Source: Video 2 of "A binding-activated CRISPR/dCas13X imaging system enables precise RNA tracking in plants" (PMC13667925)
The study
The authors build a live-cell reporter for endogenous plant mRNAs. A guide RNA directs dCas13X carrying a 24x SunTag array to the chosen transcript, and a GFP-labelled antibody fragment (GFP-cpScFv-cPIL) binds the SunTag. The fragment carries a degron meant to remove unbound probe and lower diffuse background. They apply it to FLOWERING LOCUS T (FT) mRNA.

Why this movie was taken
It is one of the time-lapse recordings used to examine FT mRNA dynamics, apparently in epidermal cells. The text describes transgenic Arabidopsis lines in a wild-type background; the species is not restated for this movie. Green should be the GFP reporter for FT mRNA, designed to appear as small spots where bound. Magenta is not defined for this movie; elsewhere in the paper it is chloroplast autofluorescence. No plasmodesmata marker is mentioned in this caption. Single panel, 12 frames, printed clock 00:00:00 to 00:00:33 (read as seconds, about 3 s per frame). No scale bar is visible.

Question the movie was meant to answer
Where is the green signal, do any discrete spots change position over time, and how do they behave relative to the cell borders?

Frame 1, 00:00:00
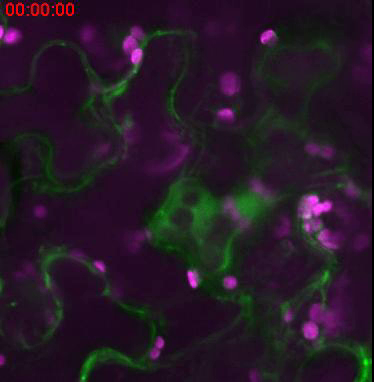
These look like leaf epidermal pavement cells, probably Arabidopsis, with interlocking lobes and a large vacuole that presses the cytoplasm into a thin layer against the wall. Actin and myosin normally stream organelles and RNA–protein particles through this layer and through strands crossing the vacuole, while plasmodesmata link neighbouring cells. FT is best known from phloem companion cells; its protein travels to the shoot tip to promote flowering, and its mRNA has also been reported to move (PMC8761650). Here dCas13X binds the FT transcript and its SunTag gathers many GFP-labelled fragments, so a tagged RNA should stand out as a spot. The recording asks whether such spots move, and whether they pause at or cross cell borders.

At the start, the reporter lies mostly in continuous cytoplasm: it follows the lobed cell edges, fills strands, and pools in a central mass around rounded dark compartments, probably small vacuoles. The vacuoles exclude it. This diffuse signal cannot be read as FT mRNA alone, because fragment that has escaped the degron would look similar. Spots are scarce. The clearest compact candidate sits in the thick band of cytoplasm that lines a lobe below the small paired chloroplasts; fainter ones lie at the left margin of the central mass and inside the lower-left cell. Brighter points along other strands, including one in the lining of the lower-right lobe, could simply be thicker cytoplasm. Chloroplasts, presumably the autofluorescent bodies, sit beside the strands. Without a wall or plasmodesmata marker, borders must be inferred.

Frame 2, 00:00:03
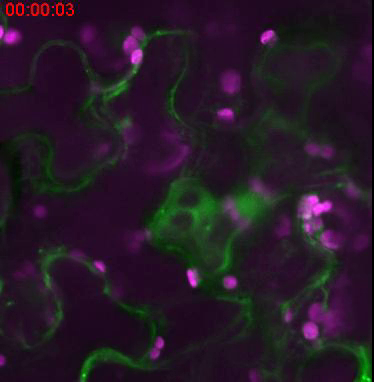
Cytoplasm is being reshaped within three seconds while the cells and most chloroplasts stay put, which fits actin–myosin streaming rather than tissue drift. Below the central mass, a thick knot of cytoplasm thins into a narrower, angled strand. On the strand below the right-hand chloroplast cluster, a bright swelling spreads out and dims, supporting the earlier caution that such points can be thicker cytoplasm.

More telling, a compact reporter spot now stands out in the central mass below the dark compartments. It is a candidate FT RNA–protein particle because it is brighter than the cytoplasm around it. It probably drifted into the focal plane, since the dark compartments also look sharper and differently shaped; assembly in so short a time is less likely, and a probe aggregate remains possible. The left-margin spot, already present, becomes slightly clearer, and the particle in the thick cytoplasmic band brightens and advances by less than its own width. The faint candidate in the lower-left cell shifts by about a quarter to a third of a chloroplast length and lengthens, so it is mobile. No spot can be followed to or across a cell border.

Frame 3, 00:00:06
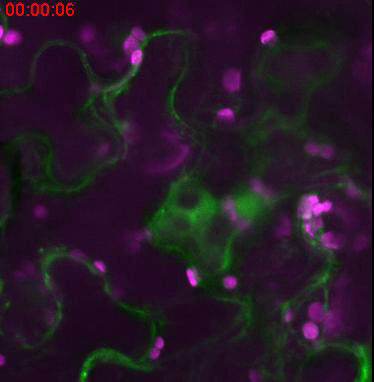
Streaming keeps remodelling the cytoplasm, but the two spots picked out in the central mass now behave differently. The one at its left margin holds its place to within about its own width, so it is either tethered, perhaps to cortical cytoskeleton or ER, or sits in slow-moving cytoplasm. The one below the dark compartments is no longer distinct. The lower compartment beside it blurs and fills with reporter haze while the upper one stays crisp, so cytoplasm has probably moved through the focal plane and carried the spot out of view; disassembly of an RNA particle need not be invoked.

Elsewhere, the strand under the upper-left chloroplast cluster loses its bright swelling as a thinner strand becomes clearer below it, consistent with redistributed cytoplasm. The smooth reporter-filled body flanked by chloroplasts barely changes; it could be a nucleus, though nothing here marks one. The lower-left candidate shifts slightly and dims, and no spot crosses a border.

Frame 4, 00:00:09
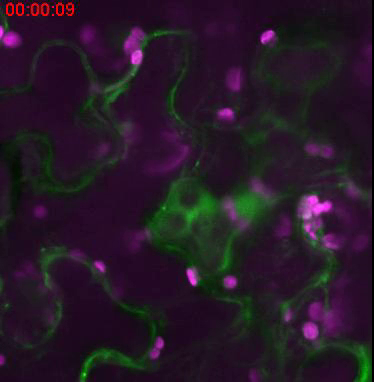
A small reporter particle, or a bead of cytoplasm, has entered one of the fine strands joining the top of the central mass to the curved cytoplasm above it. That stretch held only faint haze three seconds ago, although a faint bright point then lay where the strand leaves the mass and could be the same body. The particle is compact, isolated and slightly elongated along the strand, as expected of an FT RNA–protein particle carried by actin–myosin streaming, with some motion blur. The match to the earlier point is uncertain, so direction is not yet secure, and arrival from another focal depth or a probe aggregate remains possible. It lies on a strand that seems to run within the cell, so it says nothing yet about crossing a border.

The left-margin spot is crisper but has edged along the mass, by roughly its own width since the start, so slow local flow fits at least as well as tethering. The particle in the thick cytoplasmic band holds still in this interval. The lower dark compartment is clear of haze again, which supports cytoplasm shifting through focus rather than lasting change. Its former neighbouring spot has not clearly returned, and the lower-left candidate barely moves.

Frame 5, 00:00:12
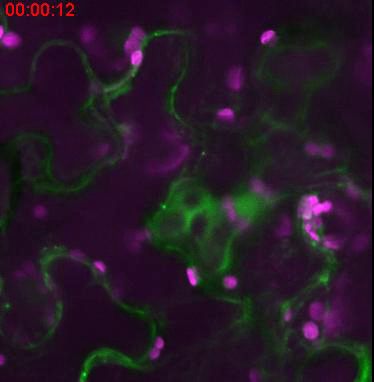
Streaming now appears to be carrying one reporter particle outward from the central mass. The compact body seen on the fine strand three seconds ago has most likely become the rounder spot farther along the same path, a little under one chloroplast length away. If those chloroplasts are about 5 µm long, it moves at roughly 1.4 µm per second. That is within the 0.6–1.5 µm per second mean range of organelles and inert cytosolic tracers in Nicotiana benthamiana leaf epidermis (PMC4591342), and too directed for diffusion to be the simplest explanation. Two clear positions cannot exclude a second particle coming into focus. Its pale look says little about autofluorescence, because the recording stores colour more coarsely than brightness; a probe aggregate remains possible. No border crossing is shown.

The left-margin spot brightens and edges on by less than its own width, adding to a slow creep along the edge of the mass. Nearby structures within this cytoplasm therefore differ sharply in mobility, consistent with weak local attachment or slow flow. Beside it, a further dark compartment sharpens within the central mass while the lower one hazes over, probably vacuolar lobes shifting through focus. The lower-left candidate stays put, but is clearer.

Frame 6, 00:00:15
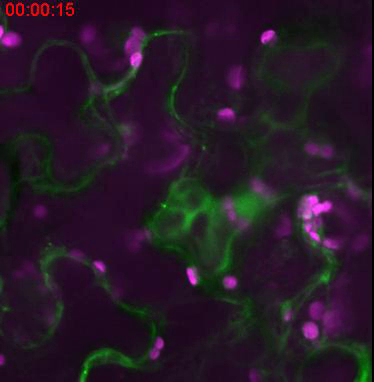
Transport along the fine strand continues outward from the central mass but has slowed for this interval. The particle advances a little under half a chloroplast length, roughly 0.7 µm per second on the same assumed scale, compared with about 1.4 µm per second before. A third position along the same path strengthens the case for one particle in directed transport. Slowing could mean motor detachment, weaker local flow or a turn out of the focal plane. Whether its signal is purely reporter cannot be judged from its tint at this colour resolution, and a probe aggregate remains possible. It is nearing the curved cytoplasm above, but no wall is marked, so neither a pause at a border nor a crossing can be claimed.

The left-margin spot hardly moves in this interval. The lower-left candidate, almost stationary over the last two intervals, shifts about a quarter of a chloroplast length and blurs into a streak, so it is not firmly anchored. Below the right-hand chloroplast cluster, the strand junction brightens slightly without changing size, more like cytoplasm gathering there than RNA assembling.

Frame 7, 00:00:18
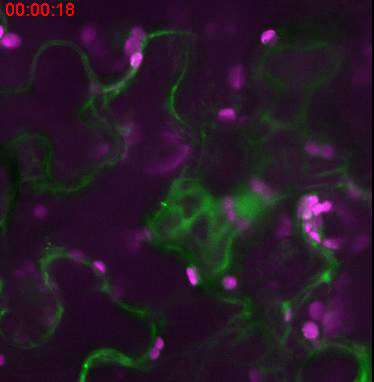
The transported particle drops out as a sharp spot on the fine strand. A faint, broader patch of reporter appears most of a chloroplast length farther along the same path, near the curved cytoplasm. If this is the same particle, it has sped up again to roughly 1.4 µm per second, and the simplest reading is that streaming is carrying it onward and out of the focal plane; fast movement blurring it, or loss of the RNA–probe complex, is possible but less likely. Its track therefore ends short of any identifiable wall, and disappearance near a possible border is not evidence of entry into a plasmodesma.

Another candidate, the bright particle in the thick cytoplasmic band below the paired chloroplasts, jumps half a chloroplast length along the band, about 0.8 µm per second, after mostly holding still. A pause followed by a run would fit intermittent actin–myosin transport of an RNA–protein particle, though a dense bead of cytoplasm could do the same. The lower-left candidate also moves on by a third of a chloroplast length toward the cytoplasm at the edge of the field.

Cytoplasm gathers at strand junctions below the central mass and below the right-hand chloroplast cluster. Inside the central mass, the partitions between dark compartments change shape again, while the left-margin spot moves less than its own width.

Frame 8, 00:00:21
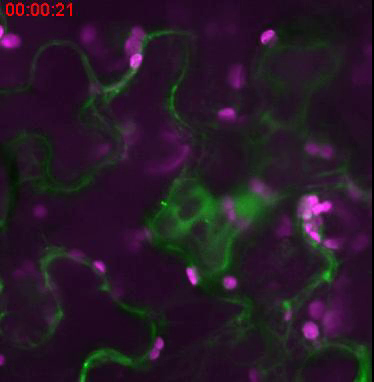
Streaming brings another candidate FT RNA–protein particle into view: a small, sharp reporter spot appears in the cytoplasmic partition at the upper right of the lower-right dark compartment, where there was only smooth haze three seconds ago. That compartment narrows while the one above it becomes rounder and crisper, so the spot was probably carried into focus as the vacuolar lobes and cytoplasm between them shifted. It cannot be matched to the spot lost earlier from this region.

The left-margin spot looks double and hardly moves in this interval, but it has crept about two-thirds of a chloroplast length along the edge of the mass since the start, near 0.15 µm per second on the assumed scale. That favours slow flow or a loose, slipping attachment over firm tethering. The particle in the thick cytoplasmic band pauses after its jump. The lower-left candidate reaches the cytoplasm at the edge of the field and can no longer be followed separately.

The knot on the strand below the central mass loosens again, as a passing pool of cytoplasm would, whereas the junction below the right-hand chloroplast cluster persists. Beyond that junction, reporter beside a small chloroplast becomes more compact, probably cytoplasm gathering around a strand branch. The transported particle does not reappear, even as a clear patch, so its fate remains unknown and no border crossing is shown.

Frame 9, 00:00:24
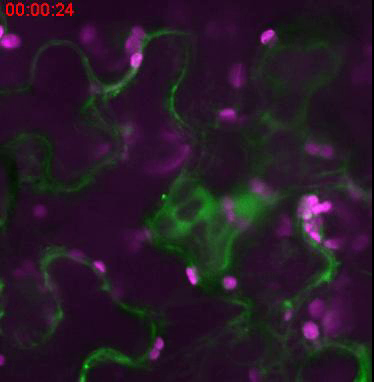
The left-margin reporter particle moves faster after a long slow creep. It shifts about half a chloroplast length along the edge of the central mass, roughly 0.8 µm per second on the assumed scale, about five times its earlier average. It also changes from an elongated or double body to a compact, rounder one. Release from a loose anchor into streaming cytoplasm, or engagement with actin–myosin transport, would fit a candidate FT RNA–protein particle. A single fast step cannot separate these from local shifting of the cytoplasm, and a probe aggregate could move the same way. No marked wall shows whether this edge is a cell border.

The spot beside the lower-right dark compartment is lost as that compartment narrows and blurs, again favouring passage through focus. Above it, an oblique cytoplasmic partition now divides the upper dark space in two, so the vacuolar outline is still changing. The particle in the thick cytoplasmic band stays paused. Below the right-hand chloroplast cluster, the bright junction spreads out, supporting pooled cytoplasm over a stable RNA assembly.

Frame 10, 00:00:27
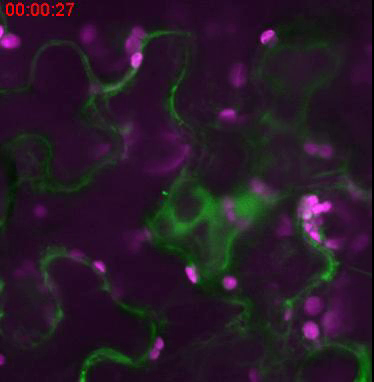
The left-margin reporter particle keeps moving, which makes its faster run more than a one-off jolt. It shifts about a quarter of a chloroplast length toward the top of the central mass, roughly 0.4 µm per second on the assumed scale, so it is slower than in the previous interval. Its shape changes again, from compact to short and uneven, perhaps two close particles or one moving during the scan. Slow streaming or intermittent actin–myosin transport would fit, and a probe aggregate remains possible. It lies just outside the brightest cytoplasm, but without a wall marker this is not evidence of a border crossing.

In the thick cytoplasmic band, the paused particle is gone from its place and a dimmer spot lies about half a chloroplast length back the way it came. Most simply it has reversed, as cargo on actin can when streaming is not one-way; loss from focus and appearance of another particle is the alternative.

Inside the central mass, the oblique partition that divided the upper dark space three seconds ago is lost, leaving one larger rounded space, while separate lobes remain below it on both sides. The short-lived partition more probably left the focal plane than marked a fusion of vacuolar lobes. Reporter at the junction below the right-hand chloroplast cluster stretches along its strand, and a thin, faint strand has become clearer beyond it.

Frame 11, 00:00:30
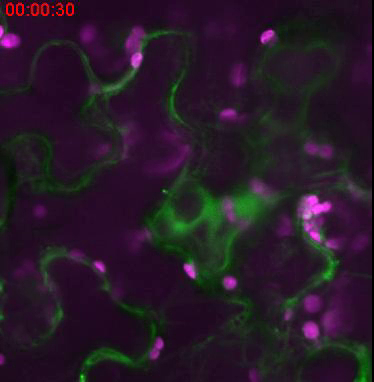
The left-margin reporter particle has almost stopped. It shifts by no more than about its own width, 0.2 µm per second or slightly more on the assumed scale, after steps of roughly 0.8 and then 0.4. Creep, a faster run and slowing again fit intermittent transport, as a candidate FT RNA–protein particle might show when it re-engages an anchor or enters slower cytoplasm. It also dims, so drift out of focus is possible. It remains beside the central mass, with no border crossing shown.

The candidate in the thick cytoplasmic band brightens and continues back along the band by about a third of a chloroplast length, roughly 0.5 µm per second. A second step in the same direction supports a real reversal, though its identity across the dim frame is inferred.

Streaming has not stopped generally: the chloroplast at the lower edge of the central mass slides about a quarter of its length along the cytoplasm, and the reporter pool beside the small chloroplast at the lower right spreads along its strand. Near that strand, a faint new spot appears, too weak to call RNA. The enlarged dark space persists, leaving vacuolar fusion possible but still unproven.

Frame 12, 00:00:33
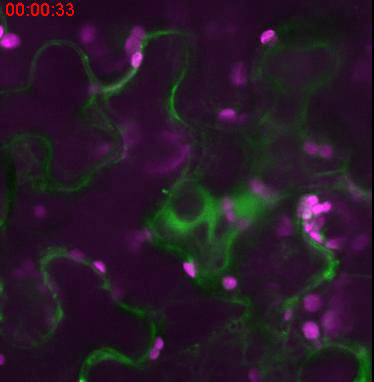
Streaming and vacuole movement keep reshaping the cytoplasm while the left-margin reporter particle pauses. It moves by much less than its own width and only lengthens slightly, which supports a re-engaged anchor or slow local flow. The candidate in the thick cytoplasmic band keeps moving back, by about a third of a chloroplast length, and is now at the edge of the field. In the central mass, broad haze below the rounded dark space resolves into a narrow cytoplasmic partition flanked by dark lobes, so vacuolar lobes have probably pushed it thinner or moved it into focus. The enlarged space above persists, leaving fusion unproven.

Small bright points appear on the curved cytoplasm at the upper left, but one frame cannot separate FT RNA–protein particles from locally thick cytoplasm. A similar faint spot at the lower right now lies more than half a chloroplast length from the one seen three seconds ago, nearer the strand. It could be the same body moving at about 1 µm per second, or a weak point already there that brightened.

Over 33 seconds, the reporter is mainly diffuse and cytoplasmic, with a few candidate particles that creep, run, pause and in one case probably reverse within it. None is shown crossing a border, and without a wall or plasmodesmata marker the movie cannot settle cell-to-cell movement.

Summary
DCas13X is designed to bind FT mRNA, and its SunTag gathers GFP-labelled fragments into a spot, while a degron should remove unbound probe. In these probable leaf pavement cells, most reporter instead stays diffuse in the thin cytoplasm, the strands and a central mass around dark compartments that are probably vacuolar lobes. Cytoplasm is remodelled throughout, as expected of actin–myosin streaming, while the cells and most chloroplasts stay in place.

Compact candidate particles are present from the first frame. The brightest that lasts lies in the thick cytoplasmic band below the paired chloroplasts: it mostly holds until 00:15, jumps half a chloroplast length by 00:18, pauses to 00:24, then probably reverses from 00:27 to 00:33. One on a fine strand, clear from 00:09 and perhaps at the strand's base at 00:06, moves outward to 00:15 and is only a faint patch farther on at 00:18. Another creeps along the left margin of the central mass until 00:21, moves faster at 00:24 and 00:27, and nearly stops by 00:33. A faint one in the lower-left cell travels about a chloroplast length to the cytoplasm at the edge of the field. Other spots come and go, probably through focus.

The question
The movie answers this partly. Reporter is mainly diffuse cytoplasm, with a few discrete candidate spots, and at least four change position. Their faster steps, roughly 0.4–1.5 µm per second if chloroplasts are about 5 µm long, overlap the 0.6–1.5 µm per second mean speeds of organelles and inert tracers in Nicotiana benthamiana leaf epidermis (PMC4591342). They therefore need no RNA-specific transport. These tracks run along or within cytoplasm that seems to belong to a cell's interior or edge.

Behaviour relative to borders is not resolved. No spot is seen crossing one, and the strand particle is lost at 00:18 before reaching any identifiable wall. Walls and plasmodesmata are unmarked here, unlike in the paper's two other recordings with PDCB1–BFP, and few particles are followed for only 33 seconds, so crossing is not excluded. Without a non-targeting guide, spots cannot be proven to be FT mRNA.

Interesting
Two particles change pace separately: the left-margin one creeps, runs and stops, while the one in the thick band holds, jumps, pauses and probably turns back. They may switch between an anchor, such as ER or cortical actin, and transport on actin; myosin XI activity is already implicated in the movement of plant P-bodies, another RNA–protein particle (PMC8153422). I am fairly sure of the left-margin motion, less sure that the reversing spot is one body, and unsure of cause or RNA content. Faster volumetric imaging with actin and ER markers, latrunculin treatment and a non-targeting guide would test this.

The smooth reporter-filled body flanked by chloroplasts barely changes throughout. It is probably a nucleus, because the paper's grp7 recording shows similar bright round bodies with chloroplasts around them, including in guard cells. Confidence is moderate. It could hold free probe or tagged transcript; a nuclear marker, plus probe expressed without guide RNA, would separate these.

The dark compartments of the central mass change shape within seconds. An oblique partition divides the upper space at 00:24 and is gone from 00:27, leaving one larger space to the end, with separate lobes still below. Vacuolar lobes may have fused, but a short-lived partition leaving focus is likelier. A tonoplast marker imaged in fast z-stacks would decide, and would show whether vacuole movement displaces the particles.

